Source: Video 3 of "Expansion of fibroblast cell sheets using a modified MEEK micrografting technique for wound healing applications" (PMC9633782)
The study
The authors grow primary human dermal fibroblasts as monolayer sheets, detach them from a temperature-responsive surface and place them on nylon dressing (control) or prefolded polyamide MEEK gauze. The sheet on MEEK gauze is cut into square islands of about 3 mm and the gauze is stretched to expansion ratios of 1:3, 1:6 or 1:9. They then test how the cells behave on each support.

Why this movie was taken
It is one of four time-lapse files, used to follow cells on the gauze. Cells were stained with the live dye NucBlue, which labels nuclei (bright spots in greyscale); woven gauze fibres are also visible. Single panel, 10X objective, sheet facing down in a culture dish at 37 °C. One image every 10 min, 433 images, printed clock 0 to 72 h; small 10 µm scale mark at lower right. The file has no descriptive caption; from file order it is probably MEEK gauze at 1:6, but this is not certain.

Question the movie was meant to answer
Does the position of the cells relative to the initial sheet edge and the gauze fibres change over 72 h, and if so, when and where?

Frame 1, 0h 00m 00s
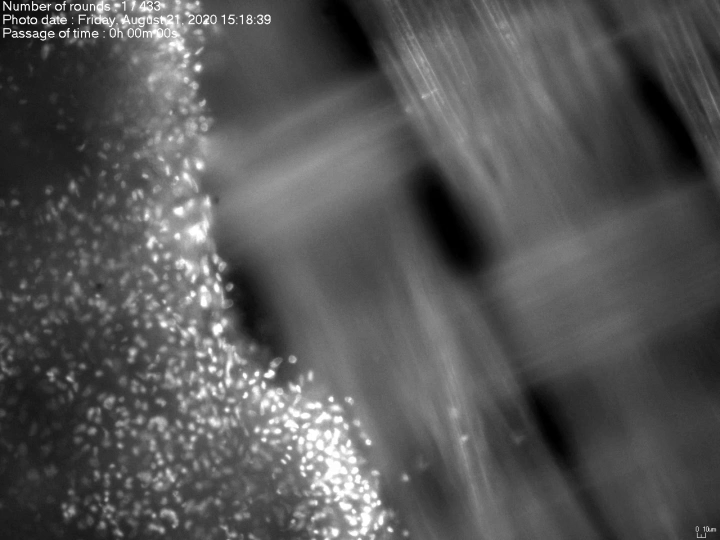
The system is a living sheet of human dermal fibroblasts lifted intact from its culture surface and carried on woven gauze. In such sheets, cells harvested by temperature change generally keep their cell-cell contacts and the fibronectin- and collagen-rich matrix they deposited, while actomyosin tension, no longer resisted by the dish, makes the sheet shrink and thicken. Fibroblasts at a free edge can normally extend lamellipodia, form integrin adhesions on a new surface and crawl outward, often aligning along fibres. The experiment asks whether they leave this edge over 72 h, and whether they follow the gauze or, since the sheet faces down, perhaps reach the dish below.

At time zero the fibroblasts are still packed in the sheet, with hundreds of NucBlue-labelled nuclei ending at an abrupt border and almost none over the yarns and pores beyond. Nuclei are brightest and most crowded along the border, especially at its lower bulge, which probably reflects cells piled up by recoil or folding after cutting, although focus also favours some regions. A few nuclei sit just outside the margin; they may be loosened cells, and one frame cannot show migration. NucBlue leaves cell bodies unseen, so protrusions could already extend past these nuclei.

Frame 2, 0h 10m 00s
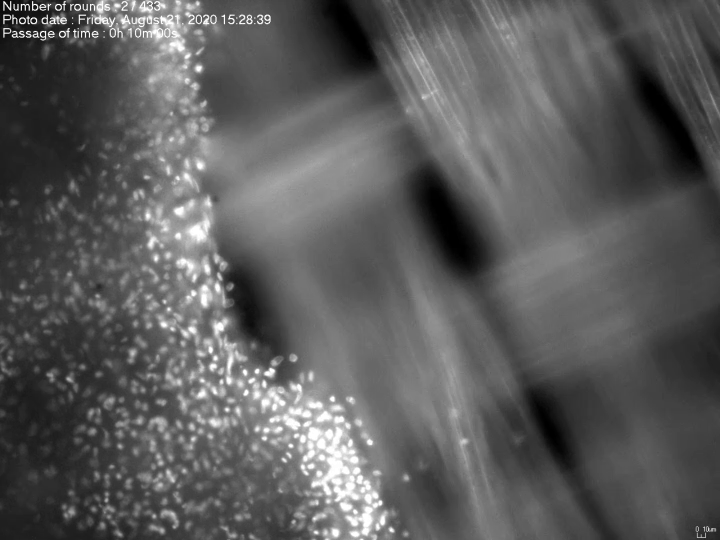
The fibroblasts have not measurably left the sheet in these first 10 minutes: the same nuclei sit along the same border, and the yarns and pores beyond it are still almost empty. In other systems fibroblasts crawl roughly 10 to 50 µm per hour, so even a moving cell would cover only a few micrometres here. Cells newly placed on a surface also usually need time to build adhesions before they advance.

The stillness does tell us that any fast elastic recoil after detachment and cutting was probably largely over before imaging began; slower actomyosin contraction could still follow. The few nuclei just outside the margin hold their places relative to their neighbours, which suggests these cells are tethered to the sheet or resting on a support rather than floating free. The crowded lower bulge also keeps its arrangement, with no visible spreading or further compaction.

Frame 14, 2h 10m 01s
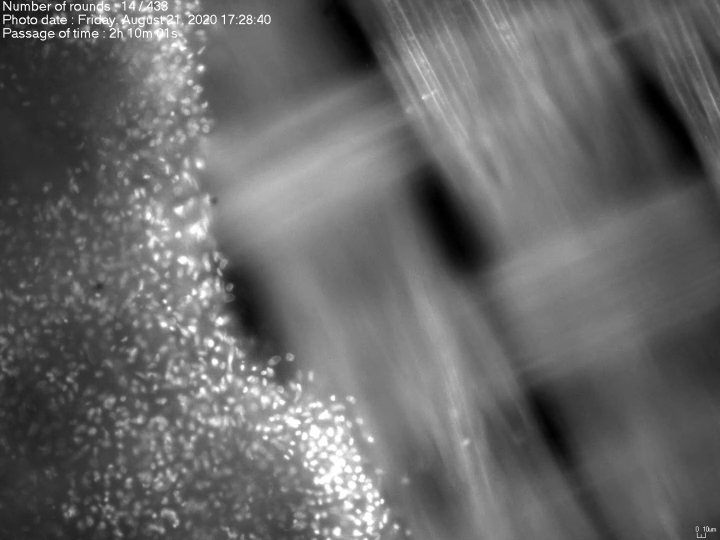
The fibroblasts still hold together as a sheet and have not begun to spread outward. Two hours of free crawling at the usual fibroblast speeds would carry a nucleus roughly 20 to 100 µm, so the stillness now means more than it did at 10 minutes. Yet the border keeps its outline, the lower bulge stays crowded, and the yarns and pores beyond remain almost empty.

The cells are probably in a lag phase, held by their contacts and shared matrix while integrin adhesions to the new support form. Poor contact with the fibres, or an edge suspended over pores, could equally hold them back. Early protrusions would not show with a nuclear dye.

The only hint of motion is at the notch above the bulge, where a loosely attached nucleus sits a few micrometres closer to the sheet while the gauze stays in place. This could reflect weak actomyosin pull or local cell rearrangement, but it is too small to establish contraction of the whole sheet.

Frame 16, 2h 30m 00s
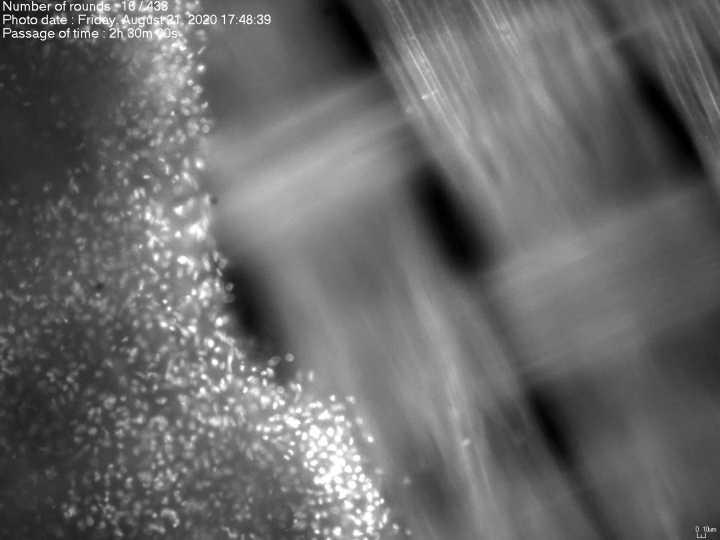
The fibroblasts remain held in the sheet, with no visible outgrowth or retraction over these 20 minutes. At usual fibroblast speeds a freely crawling cell would move only about 3 to 17 µm in this time, so slow movers could escape notice, but a fast one should have shifted against its neighbours, and none clearly did. The border nuclei, the crowded bulge and the almost empty gauze all keep their arrangement.

The loosely attached nuclei at the notch also hold their places to within about a micrometre. This does not settle whether actomyosin is drawing them in: the earlier inward shift was only a few micrometres in two hours, a pace that would be too small to see in 20 minutes. The nuclei beside the open pore stay put too, probably because cell contacts and shared matrix anchor them to the sheet, though attachment to a support outside the focal plane is also possible. The lag before any migration therefore continues.

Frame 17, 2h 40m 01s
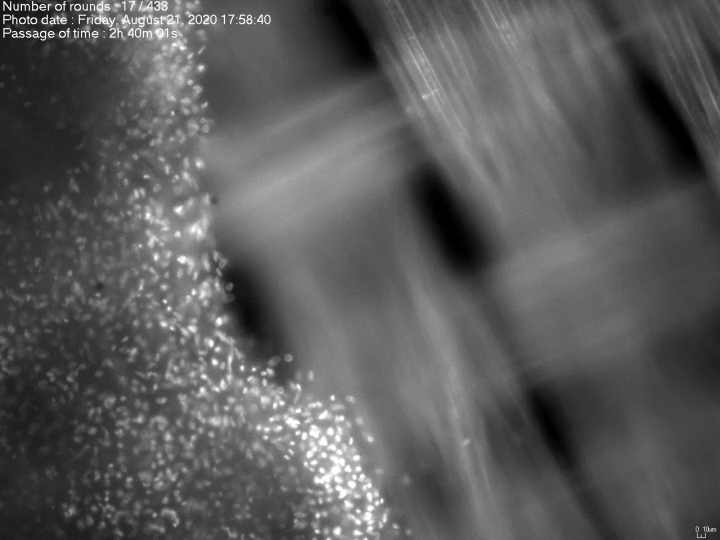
The fibroblasts stay anchored in the sheet over these 10 minutes, with neither outgrowth nor retraction. The most loosely placed cells are the most telling. The paired nuclei beside the open pore and the two rounded ones at the notch keep both their positions and their spacing, so these cells are not drifting free. A slow pull of a few micrometres per hour at the notch would not show in so short a time and remains possible.

Contacts and shared matrix probably still bear the load on these edge cells while adhesions to any new surface mature, but nuclear position cannot show whether lamellipodia are already probing the yarns. Ten minutes would hide a slow crawler, so this only slightly extends the lag. Gauze and sheet background dim together by about 15% in this single step while nothing moves, so this is a change in illumination or exposure, not a cell response.

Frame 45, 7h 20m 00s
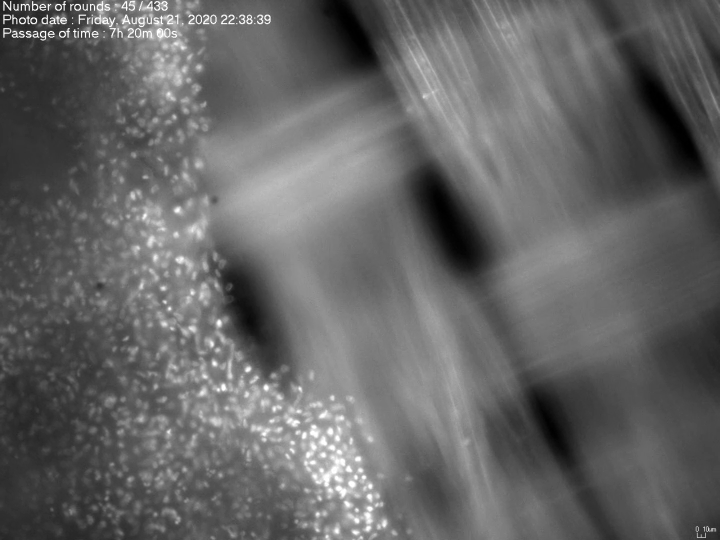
The fibroblast sheet is slowly retracting at the notch above the bulge, while the rest of its border holds. The rounded nuclei at the notch move steadily back toward the sheet, by roughly 10 to 15 µm in under five hours. Their neighbours move with them and more of the open pore is uncovered, while the gauze stays fixed. The pace, about 2 to 5 µm per hour, is too slow to see over 10 to 20 minutes.

Actomyosin tension passed through cell contacts and shared matrix probably draws in this unsupported stretch. The paired nuclei farther up the pore and the outer bulge barely move, so anchorage may differ along the edge, though passive sagging or relaxation of a fold is also possible.

No nuclei have advanced onto the yarns, so outward migration is still absent. The crowded nuclei look dimmer, but bleaching or focus could explain that without cell loss.

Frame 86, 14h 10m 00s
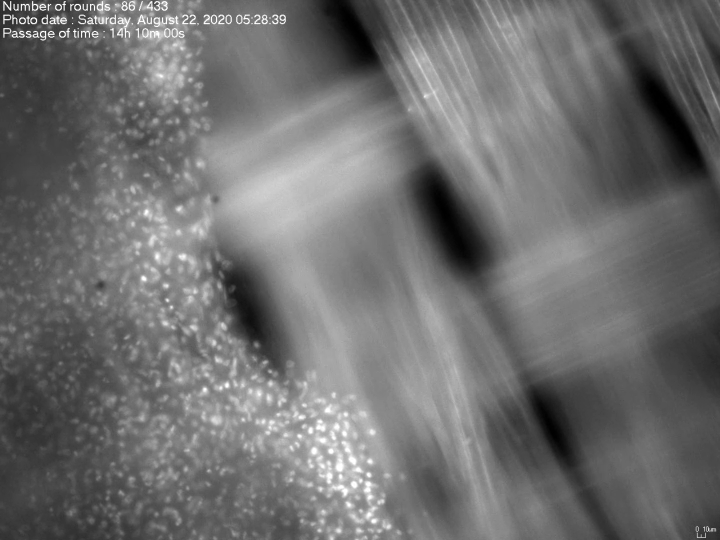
The fibroblasts have stopped retracting at the notch and are now rearranging within the sheet, with a first slight outward movement at its margin. The rounded notch nucleus creeps back outward by about 5 to 8 µm over these seven hours, while the paired nuclei beside the open pore hold their places, so the pull I inferred earlier has probably come into balance with adhesion or matrix stiffness.

Between these cells, a few nuclei shift to the lip of the pore, and one now sits clearly at its rim, advancing gradually by roughly 10 to 20 µm. The outer margin of the bulge also creeps outward by about 10 µm, while the spacing between nuclei that can be told apart stays near 15 µm. Cells may be sliding down from a pile-up, although relaxation of the sheet could look similar.

A dark line has become clearer behind the pore edge. It runs parallel to the yarn and nuclei remain around it as before, so it is more likely a gap between gauze fibres showing through as the nuclear glare fades than a crease or tear. The yarns beyond still lack migrating nuclei, so this is local loosening, not established outgrowth.

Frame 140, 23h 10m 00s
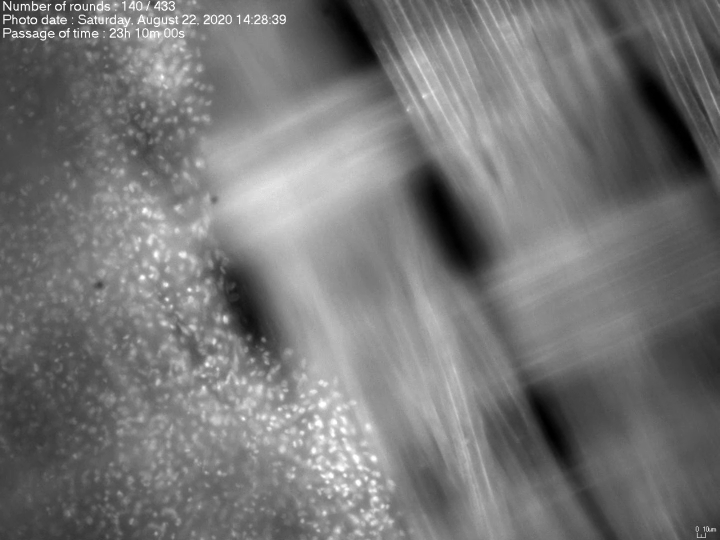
The fibroblasts are now edging outward around the pore, while the sheet behind them stays populated. The nucleus at the notch continues gradually outward, by about 15 µm along the lower end of the pore, more than undoing the earlier retraction. The larger, fainter pair higher on the pore's lip, present since the start, shifts only a few micrometres over the opening; these may be flattened cells or cells lying at another depth. Neither group has left the sheet.

The dark line behind the pore darkens, and a broader dark band becomes clearer farther up the border. Nuclei lie across the upper band in undiminished number, and it lies where the repeat of the weave predicts the next open pore. Both features therefore probably belong to the gauze, coming into view as the nuclear signal fades relative to the fibres, and do not show the layer pulling apart.

The front of the bulge moves only a few micrometres. The yarns beyond remain essentially without nuclei, so by 23 h this is slow marginal spreading, with no clear crawling along fibres.

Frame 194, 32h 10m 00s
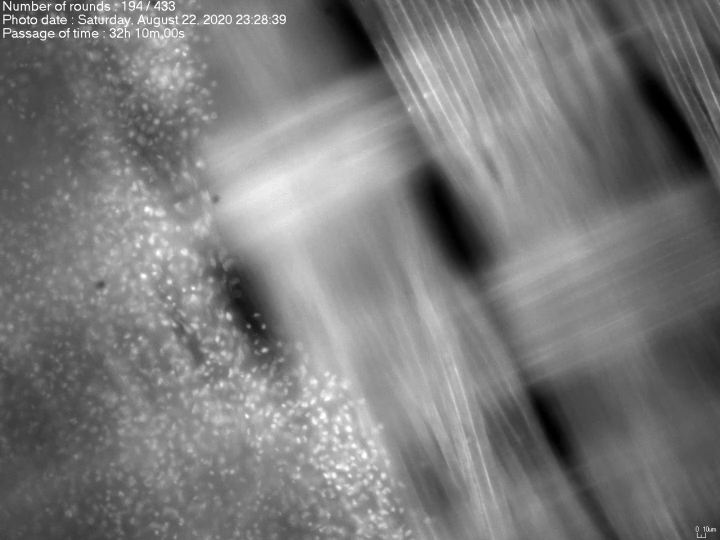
Fibroblasts are now moving out of the packed sheet into the open pore, the first clear sign of individual outward migration. After about 24 h, nuclei at the pore's lower lip move in front of the opening one by one. Several lie there by about 28 h, and three now stand apart from their neighbours. They move roughly 20 to 40 µm over a few hours, within the usual fibroblast range, and in different directions rather than as a block, which favours active crawling over sagging of the sheet.

A pore has no fibre to grip, so these cells probably pull on deposited matrix, neighbouring cells or the dish below; nuclei alone cannot show which.

The front of the bulge advances about 5 to 10 µm, with scattered nuclei now overlapping the adjacent yarn. At its foot, in the last hour or so, a blurred nucleus steps some 20 to 30 µm ahead of its neighbours, probably the first cell to leave the border there, and its blur suggests another depth. The dark band farther up the border keeps its nuclei, so it gives no sign of cells leaving it. The distant yarns remain empty, and nothing yet shows cells following fibres.

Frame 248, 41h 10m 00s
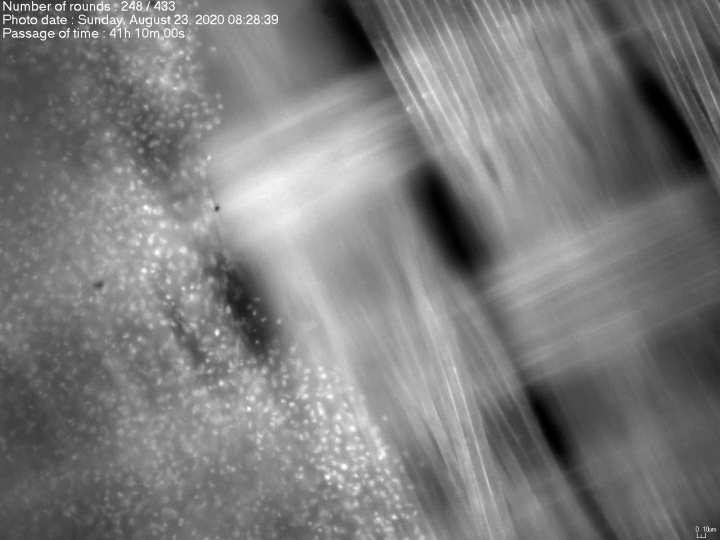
Individual fibroblasts are now crossing the pore and leaving the sheet at three places, while the packed front creeps. About eight nuclei stand over the pore, against about five at 32 h. They progress up its length and change their spacing, which strengthens the case for crawling over sagging, and one has reached the pore's far rim.

On the adjacent yarn, a blurred nucleus climbs from the upper end of the bulge after about 36 h and now lies some 50 µm ahead of the rest. At the bulge's foot two or three more blurred nuclei cross the gauze singly and now stand roughly 40 to 95 µm beyond the border. Their blur puts them at another depth than the sharp nuclei of the sheet, perhaps on the dish below or another face of the gauze.

The bulge's own front gains only about 10 µm, roughly 1 µm per hour, with its nuclei as closely spaced as before. Contacts and crowding probably hold these cells back, since those that get free go much farther. It follows the yarn margin, but the sheet edge already ran that way.

Farther up the border, marginal nuclei edge outward by about 10 µm and the first reach the crossing yarn, while the dark band behind them stays populated. Gauze farther out remains without visible nuclei.

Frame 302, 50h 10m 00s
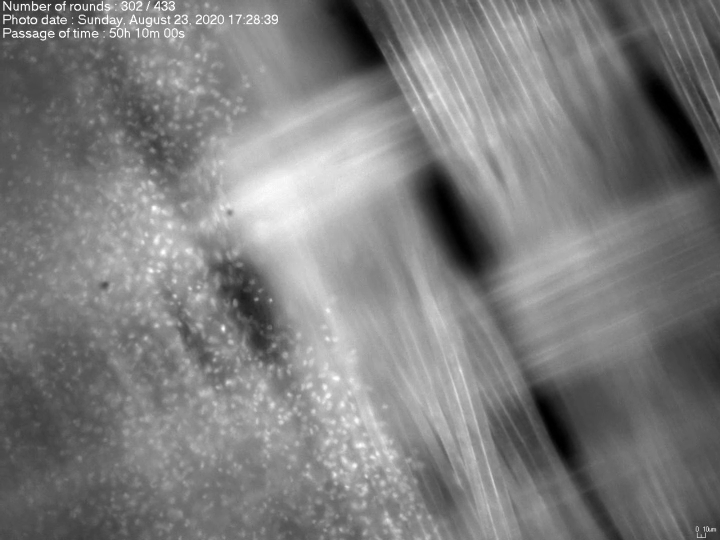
Fibroblasts now lie ahead of the packed sheet on the yarn beside the pore, and dim single cells are spreading beyond them. By 44 h the nucleus that had climbed from the bulge leads. At about 45 h a second comes from the pore's far rim: it sits still for half an hour, then shifts nearly 30 µm within ten minutes. That is too quick for steady crawling and suits an abrupt release of the trailing edge, a known part of fibroblast movement (PMC10881163), or recoil of a stretched bridge over the pore. The leading position then stalls or falls back slightly while more nuclei come up from the bulge, forming by 50 h a loose column about 50 to 75 µm beyond its former upper end. The gauze shifts by about 7 µm, too little to explain this.

Moving lengthwise along the yarn fits contact guidance, though a film of matrix or cells could also carry them.

Beyond this column and off the bulge's foot, roughly ten faint, blurred nuclei travel singly over yarns and pores, up to about 110 µm past the border. They probably lie at another depth, perhaps on the dish.

The bulge front creeps outward by about 5 to 10 µm, and the upper border becomes ragged, its outer nuclei advancing about 30 µm. Cells in the pore increase slightly.

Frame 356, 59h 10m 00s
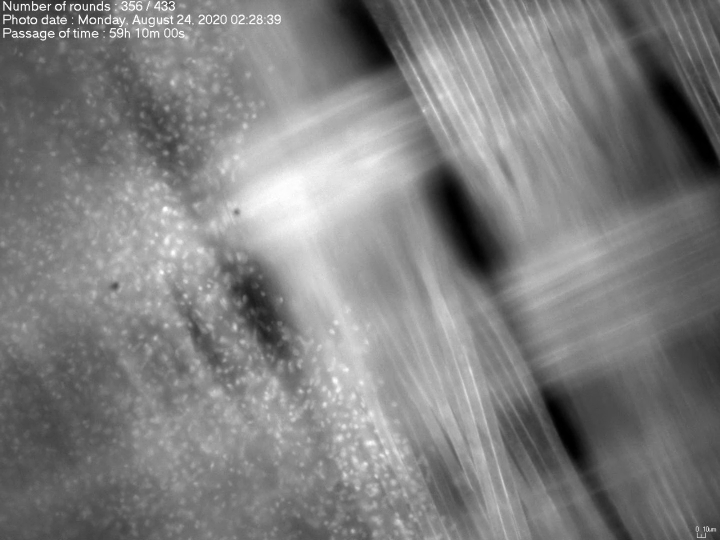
The fibroblasts are consolidating their foothold on the yarn, while many more are already dispersing singly across the gauze field. On the yarn, cells behind catch up with the leaders while the leading position hardly advances. Measured against the gauze, which has itself drifted by about 12 µm, the front nucleus wavers and gains at most about 10 µm. From about 55 h several nuclei move up on its outer flank, so by 59 h the loose column has become a broader group extending partly across the yarn.

The wider escape is easy to miss because its nuclei are faint and blurred. About twenty can now be followed at once, against ten at 50 h, reaching about 200 µm beyond the border over the farther yarns and the next pores. Most crawl at 5 to 20 µm per hour, with a shared general heading, and their paths show no clear preference for the direction of the fibres beneath. This weakens the case for strict contact guidance and suggests a surface other than the yarns, probably the dish below, although nuclei alone cannot give depth.

The sheet's own front barely moves, so the cells still packed together are probably held by their neighbours and matrix. Pore nuclei do not clearly increase. The dark band and line behind the edge keep their nuclei and their place in the weave.

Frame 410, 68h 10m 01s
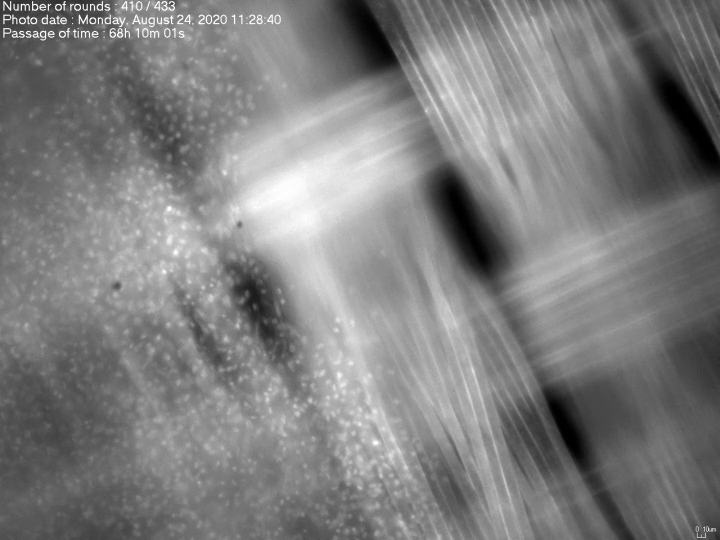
A fibroblast has now broken away from the group on the yarn, the clearest escape among the sharply seen cells. One nucleus moves from the group's outer flank across the yarn by about 62 h. It then runs roughly lengthwise ahead of the others, covering 50 to 60 µm by 63h 50m, and creeps only a further 30 µm or so by 68 h. The burst, near 35 to 40 µm per hour, is typical of a fast, freely crawling fibroblast, so losing contact with neighbours probably let it speed up. The nucleus also grows fainter and more blurred as it goes, so it may be changing depth as well as place. Its lengthwise run fits contact guidance, though one cell is weak evidence.

The remaining group holds position or slips back slightly, and cell-cell tethers are one likely brake. Farther out, the dispersed cells continue: some fifteen dim nuclei at a time crawl over distant yarns and pores, up to about 200 µm beyond the border, so the escape on the yarn is one of many.

The bulge and upper border hardly advance, and nuclei in the sheet keep their spacing, so outward movement is now mostly by single cells. Pore numbers stay similar.

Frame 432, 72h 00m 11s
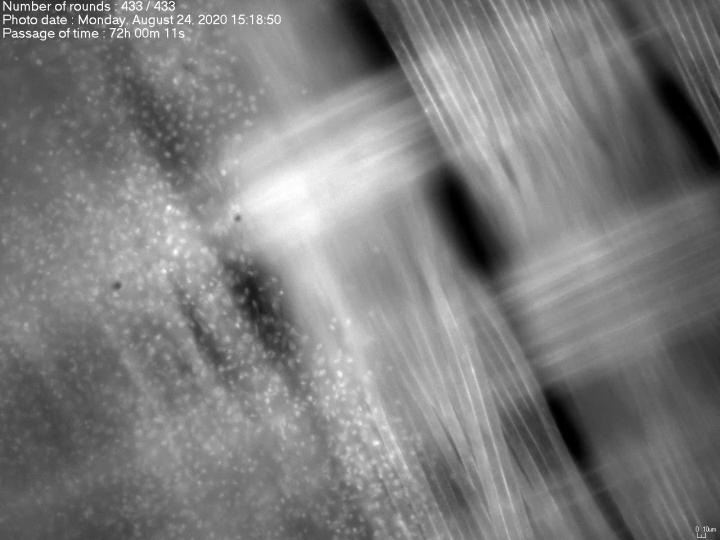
The fibroblasts end the movie holding their packed margin while dispersed cells keep moving beyond it. On the yarn, three close leading nuclei change spacing but stay within roughly 10 µm of their 68 h position. The single escapee remains separate, about 100 µm ahead of them, and creeps less than 10 µm more, so its earlier burst was brief. Its slowing may reflect poor adhesion, a change of surface or normal pausing.

In the pore, nuclei keep shifting around one another, many elongated along its length, with no clear net influx. Their anchorage remains unknown. The packed upper border barely moves, though a dim nucleus ahead of it travels farther out. Over the distant yarns and pores about ten to fifteen faint nuclei can still be followed, the farthest a little over 200 µm from the border.

Over 72 h, then, cell position did change: early local retraction at the notch, movement into the pore after about 24 h, single cells leaving the bulge's foot from about 32 h, and cells ahead of the bulge on the adjacent yarn by about 41 h. Dispersal widened greatly after about 48 h. Fibre guidance remains only partly supported, because the dispersed cells cross the weave without following it.

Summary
Human dermal fibroblasts lifted as a sheet keep the contacts and matrix that bind them together, so an individual cell must loosen those ties and find new adhesion before it can leave. For the first 2.5 h the sheet held its border, with dense nuclei and almost empty gauze beyond. By about 7 h the notch above the crowded bulge had retracted roughly 10 to 15 µm, probably through actomyosin tension; it then stopped and reversed by 23 h. Nuclei entered the nearby pore after about 24 h. From about 32 h single, blurred nuclei left the foot of the bulge, and by 41 h one stood on the adjacent yarn ahead of the bulge. After about 48 h this dispersal widened to about twenty nuclei at a time, moving at about 11 µm per hour (median), the farthest a little over 200 µm beyond the border. The packed front itself crept only about 45 µm in 72 h and had nearly stopped by 59 h. On the yarn, one cell crossed from the group and ran 50 to 60 µm ahead at about 62 to 64 h, ending about 100 µm in front of it. The gauze drifted by about 23 µm, mostly between 46 and 64 h, and these figures allow for that.

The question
Largely answered for position. Cells moved relative to the initial edge: the border is almost unchanged at 2h 30m, loosened at the pore by 23h 10m, and clearly passed at 50h 10m, with nuclei in the pore, along the adjacent yarn, outside the upper border and, faintly, over farther yarns and pores. Position relative to the fibres is less certain. Nuclei overlie yarns, but the sheet faces the dish, and the dispersed nuclei are blurred and cross the weave with no clear preference for fibre direction, so these cells are probably on the dish. Fibre guidance is unproven, and one field cannot represent the whole gauze.

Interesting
First, most of the escape is nearly invisible. The dispersed nuclei are only slightly brighter than the gauze and appear when the fixed background is removed; the same treatment finds none moving out before about 32 h, and it finds many dim outgrowing nuclei in a companion movie of the same study. I am confident that they move, less so about their depth. Depth imaging, a non-adhesive dish and fibronectin-coated gauze would show which surface they use.

Second, the dark upper band lies about one weave repeat from the open pore, and nuclei cover it in constant number; the inner dark line stays fixed to the gauze. Both are probably gauze showing through, so they give no evidence of tearing under tension. I am fairly confident. Confocal stacks with actin and fibronectin staining would confirm it.

Third, nuclear signal fell strongly while the spacing of separable nuclei stayed near 15 µm, so fading should not be read as the bulge thinning. Bleaching is the simplest cause, though focus and some cell loss could contribute. Hoechst-type dyes can slow proliferation at higher doses (PMC11468280), so unexposed controls, endpoint counts, EdU and a death stain would be useful.

